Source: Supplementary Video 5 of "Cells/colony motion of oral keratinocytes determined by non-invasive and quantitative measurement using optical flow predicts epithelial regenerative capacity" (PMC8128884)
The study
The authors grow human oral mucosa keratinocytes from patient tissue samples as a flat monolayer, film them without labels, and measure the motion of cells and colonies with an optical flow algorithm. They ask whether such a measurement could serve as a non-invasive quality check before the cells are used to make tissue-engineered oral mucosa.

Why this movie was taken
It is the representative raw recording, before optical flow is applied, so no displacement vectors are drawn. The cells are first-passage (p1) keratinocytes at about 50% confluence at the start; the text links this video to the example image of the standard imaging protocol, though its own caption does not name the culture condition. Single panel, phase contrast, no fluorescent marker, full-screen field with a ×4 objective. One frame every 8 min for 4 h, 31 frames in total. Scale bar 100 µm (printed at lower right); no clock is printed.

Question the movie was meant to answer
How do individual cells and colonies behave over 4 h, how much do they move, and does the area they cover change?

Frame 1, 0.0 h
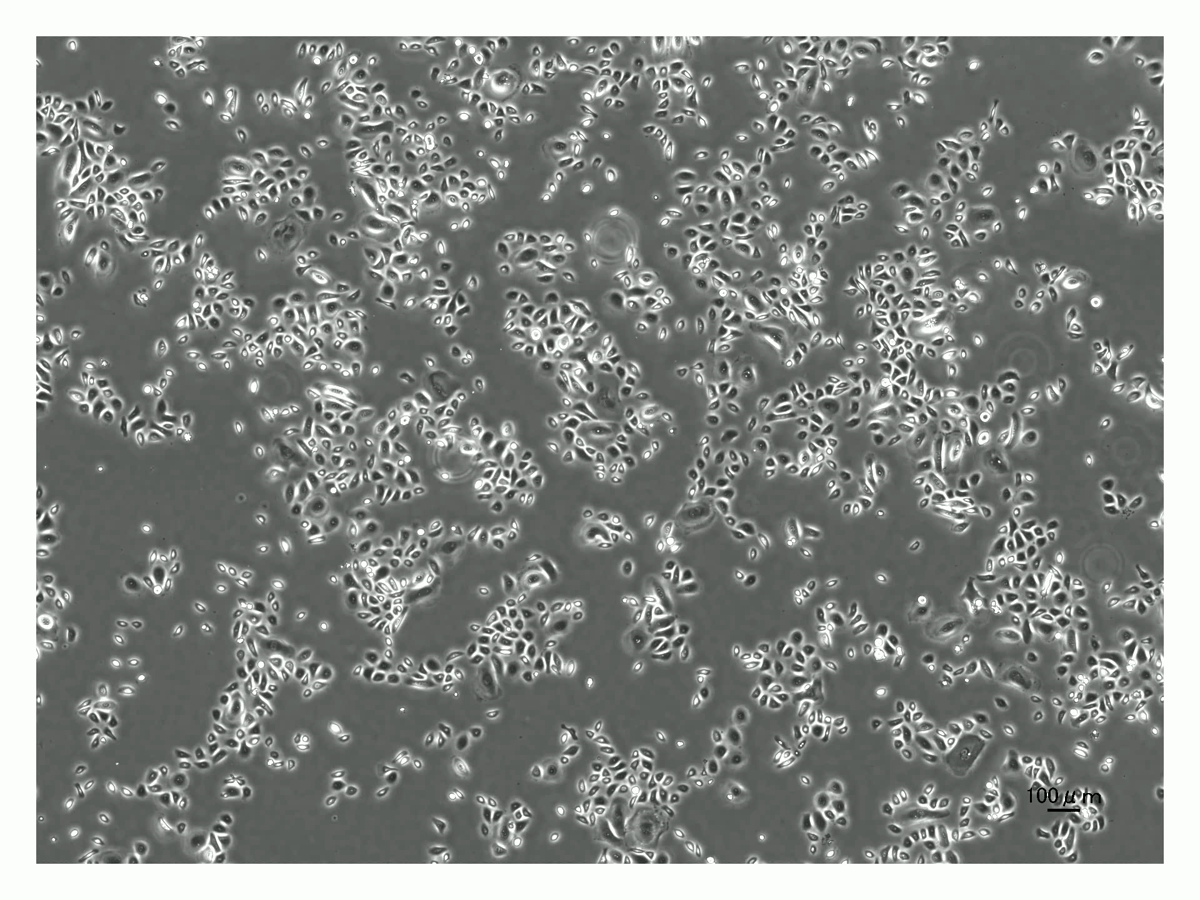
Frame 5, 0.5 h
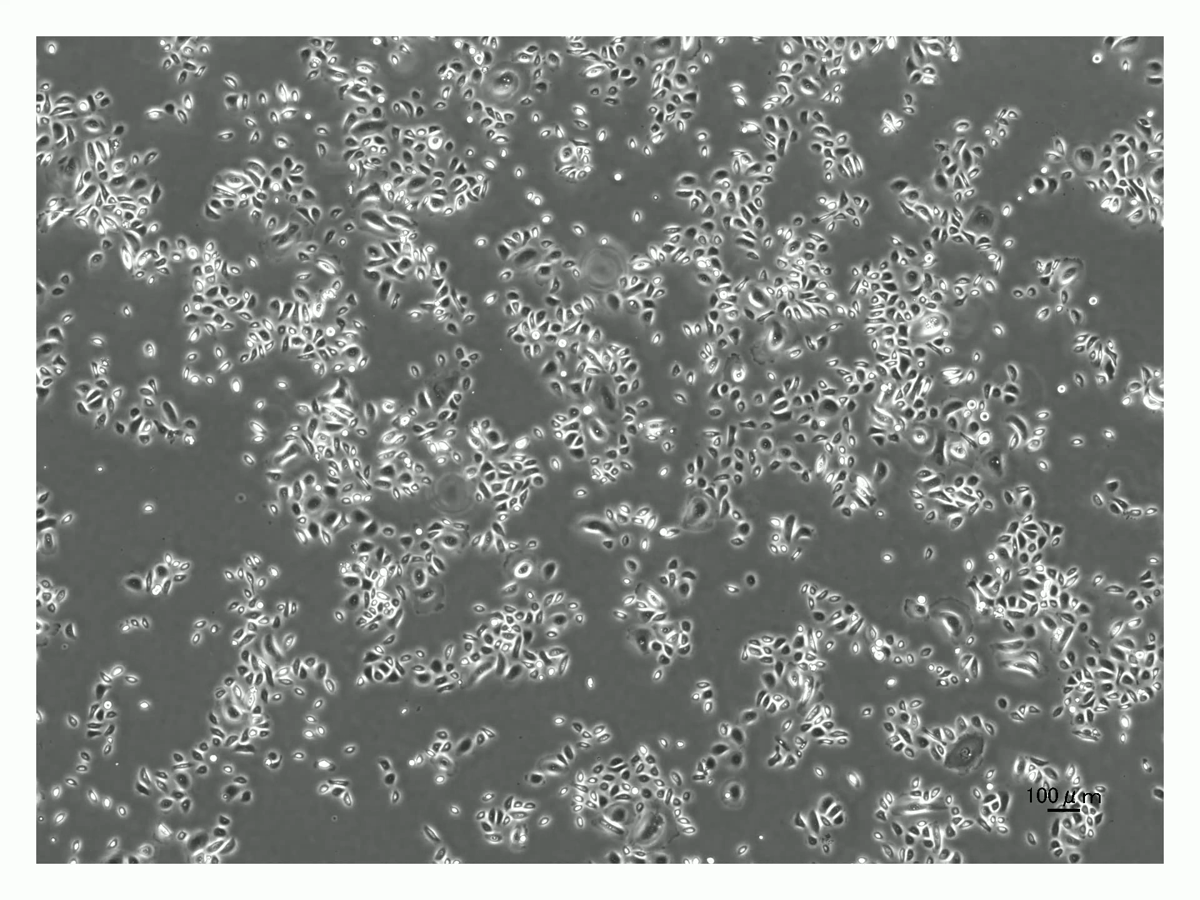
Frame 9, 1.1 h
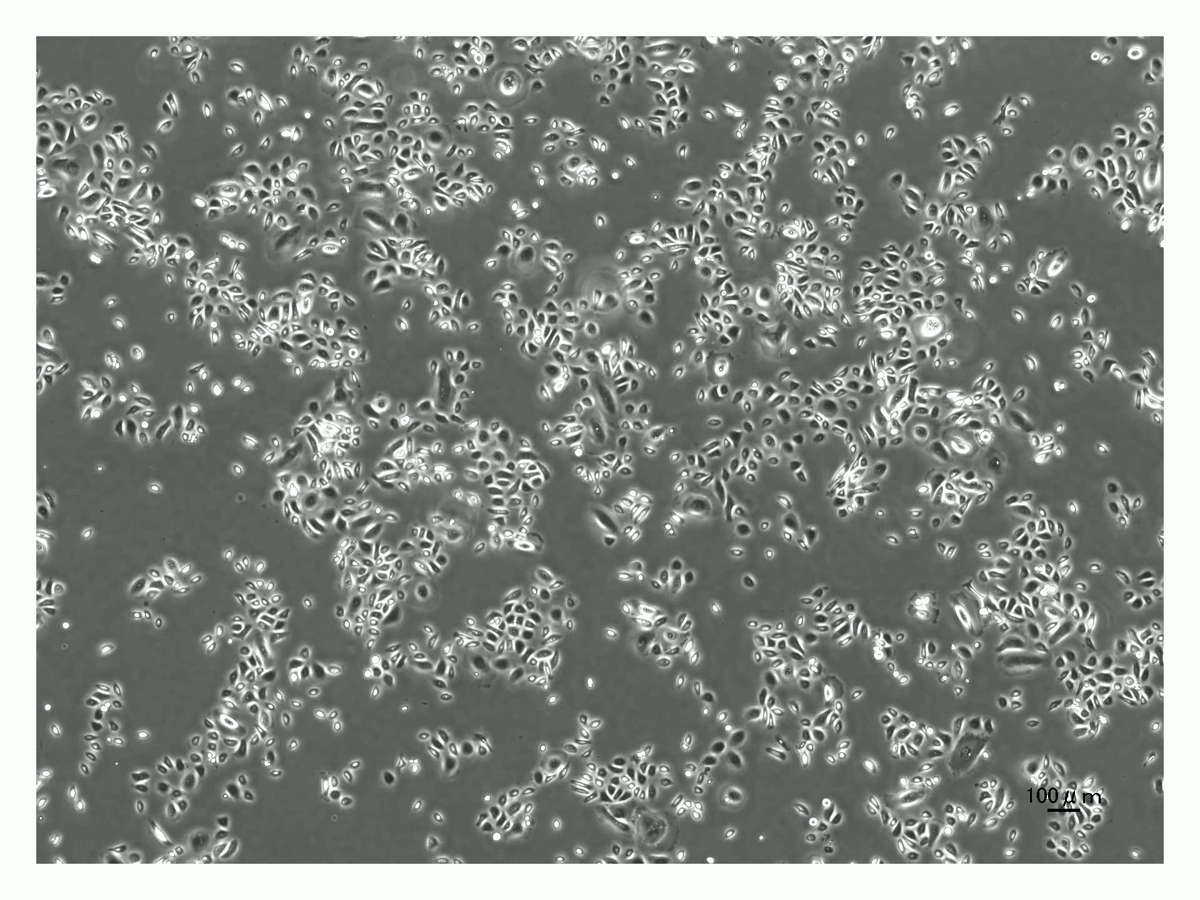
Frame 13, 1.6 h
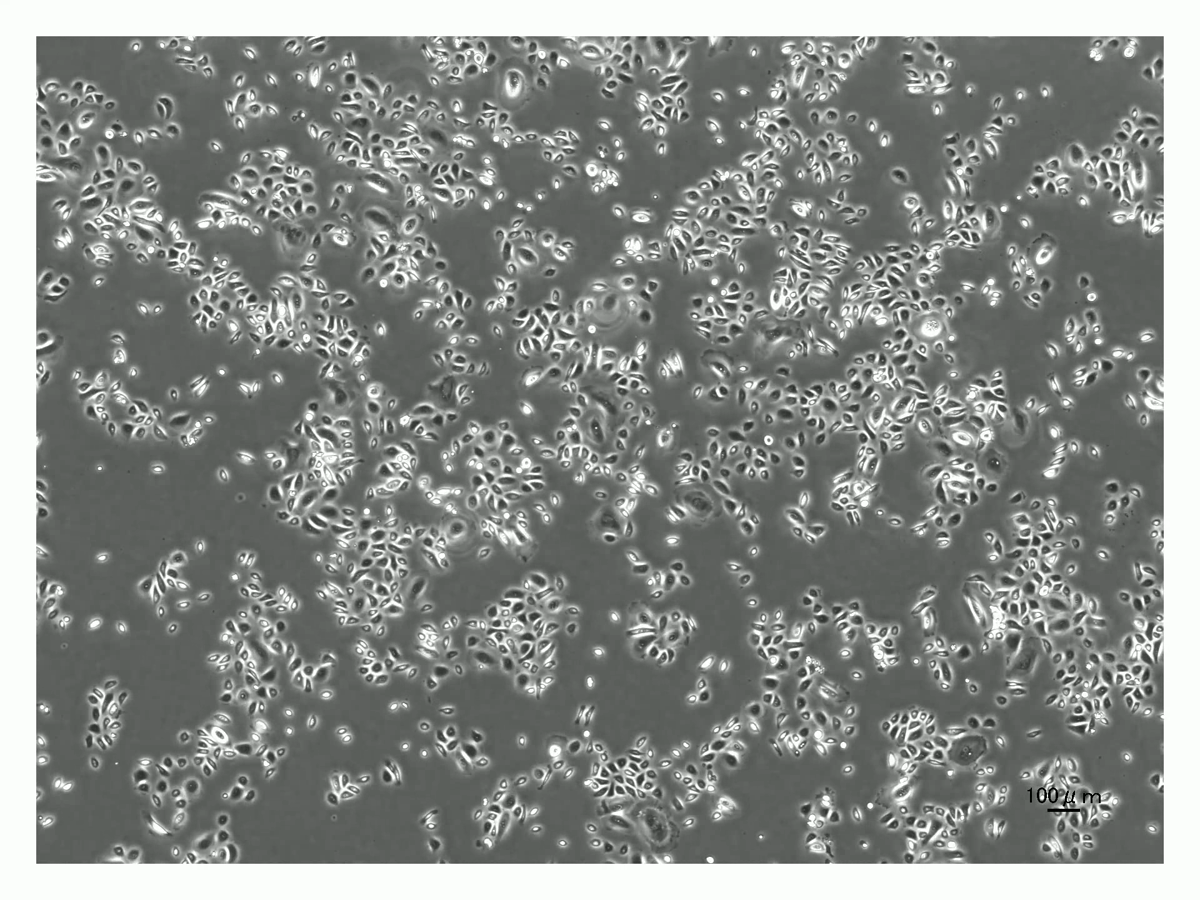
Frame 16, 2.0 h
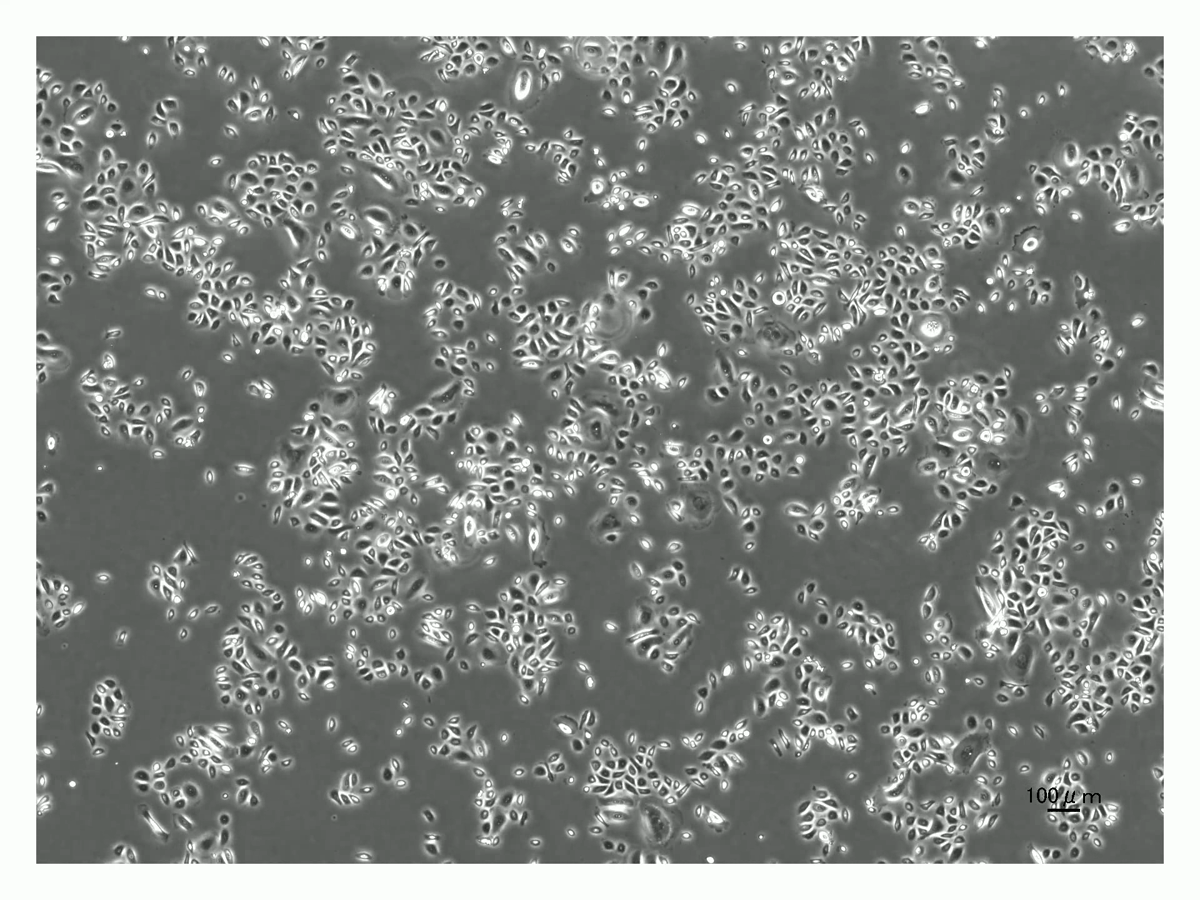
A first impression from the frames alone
Colonies keep their territory although their members crawl, mix and exchange. Frames and earlier measurements: small cells move a cell length or more per half hour. By 4 h about a third of the initially empty surface has been occupied and over a quarter of the initially covered surface vacated. Yet coverage smoothed over about 80 µm still resembles the start, and the area of cells plus halos rises only from about 50% to 53%. Known: keratinocytes deposit laminin-332, and weak cadherin contacts can hold moving cells together. Inference: either a deposited matrix footprint or weak cohesion stores the colony pattern while individuals turn over. The null explanation is that 4 h of poorly persistent crawling is too short to erase an 80 µm pattern, and this has not been excluded.

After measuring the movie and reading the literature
Free crawling can explain why cell patches persist
In one film, patches of cultured mouth-lining cells still resemble their starting pattern after four hours of crawling, and simulated cells that ignore each other and the surface keep the coarse pattern just as well, though a small extra memory at finer scales is not ruled out.

The first reader saw colonies that hold their ground while their members crawl, and suspected a matrix footprint or weak cohesion. The observation is real in this one film. Drift is negligible and coverage rises only from 46% to 50%. About 31% of empty ground is gained and 29% of covered ground vacated, yet coverage smoothed at 80 µm still correlates at 0.83 with the start. Exchange of members between colonies was not counted. Cell speed, about 48 µm/h in a checked interval, agrees with the paper's 46 µm/h.

The reader's own refutation test can be run. Non-interacting walkers started at the detected cells and moved by measured track segments in random directions. In 6 of 6 runs they keep as much of the cell-density pattern at 80 µm after 4 h (0.895 to 0.921) as the real cells (0.80). For coverage, 1 run gives 0.85 against 0.83. Walkers confined to the initial colonies would keep 0.96, so strong territorial memory would have shown. At the stated scale nothing is left to explain.

Several measurements go against a complete account. Real patterns fade faster than the walkers' in the first two hours and then level. At 160 to 260 µm the cells keep 0.42 +/- 0.04 at 4 h, above crowding-matched walkers (0.22 +/- 0.05) and slightly above walkers with fixed speed classes (0.32 +/- 0.07), though below walkers only 30% confined (0.54). At 40 µm free patch walkers keep less coverage than observed (0.65 against 0.74). Vacated ground is re-covered more than never-covered ground in 13 of 13 overlapping frames. That excess sits mainly within 12 µm of existing cells and reverses beyond 30 µm, as flickering edges could give.

Direction tests do not show inward turning: edge cells drift outward, with a tracking bias toward the open, while a small surviving sample at 96 min ends slightly more often on old ground. Calcium is only 0.06 mM, which should keep cadherin contacts weak.

A slow subpopulation and slowing in crowds, measured here and reported at high confluence in the paper, are the likeliest cause of the levelling; this is inferred. Laminin staining, conditioned surfaces and cadherin block cannot be tested from the film.

The 4 independent challenged movies keep 0.92 to 0.98, compatible with slower cells but confounded by density. The paper already plots near-constant area. Footprints are known in other epithelia; this film does not require them.

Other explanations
1) Deposited-matrix footprint (about 10% as a contributor). For: ground vacated at least 64 min earlier is re-covered within 32 min more often than matched never-covered ground, 0.212 against 0.167, in 13 of 13 frames tested; the 16-min version agrees in 15 of 15; memory-free walkers show the opposite (0.159 against 0.184). Frames overlap in time, so these are not independent. Against: the excess lies mainly within 12 µm of present cells (0.53 against 0.27, then 0.43 against 0.26), shrinks to 0.30 against 0.25 at 12-20 µm and 0.20 against 0.18 at 20-30 µm, and reverses beyond 30 µm. That is what flickering edges, cells that turn back, or halo errors could give, which the painted-patch simulation does not model; wholly confined walkers show an excess at every distance. The deciding test, laminin-332 staining or a conditioned surface, cannot be run here. 
2) Weak cohesion (about 12% as a contributor). Against: at local coverage 0.2-0.5 cells drift outward by 6 to 10 µm per 32 min (n = 609 and 1385 overlapping displacements), with the bias that cells in the open are easier to track; medium is 0.06 mM calcium, where cadherin contacts are expected to be weak (established knowledge). For: initial coverage at real endpoints against rotated ones is -0.023 at 32 min (n = 6025), -0.001 at 64 min (n = 1840) but +0.027 +/- 0.011 at 96 min (n = 787 surviving tracks). Cadherin block, raised calcium and collective motion were not tested. 
3) Slow subpopulation and crowd slowing: part of the preferred account; needs no attraction. 
4) Drift, focus or fixed optical pattern: drift excluded; a few out-of-focus rings are visible, and their share of the retained pattern was not measured.

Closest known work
Nearest opened: PMC8128884 (source): same movie; near-constant area, speed and slowing at high density reported; pattern retention not measured. PMC8257581 (opened in passages): MDCK, Caco2 and RPE1 cells leave long-lived footprints that steer them to visited ground; same as the proposed mechanism, but isolated cells on micropatterns with conditioned substrates. PMC3341393 (opened in passages): keratinocytes deposit a laminin-332 matrix that binds cells strongly and suppresses migration; no colony-pattern test. PMC10392064 (opened; only culture and imaging passages returned): same group, EGF/EGFR and oral keratinocyte motility. PMC6904747 and PMC5507264 (search abstracts only): optical flow of keratinocyte colonies; density-dependent random motility of epithelial cells. What is left as new: only the numbers for pattern retention and the walker comparison; no new biology.

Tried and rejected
Registration including the white border gave meaningless zero shifts; redone on the cropped field. A first cell detector put false points between halos; replaced, with some cells still missed. A first script on the other movies returned nothing; rerun on five frames. Gaussian walkers with the direct, survivor-biased displacement keep 0.93 of coverage at 80 µm; not used as main evidence because that displacement is biased low. At 0.7 times the displacement, free patch walkers keep 0.75 at sigma 40 µm (0.74 observed) but still only 0.30 at 160-260 µm against 0.40.

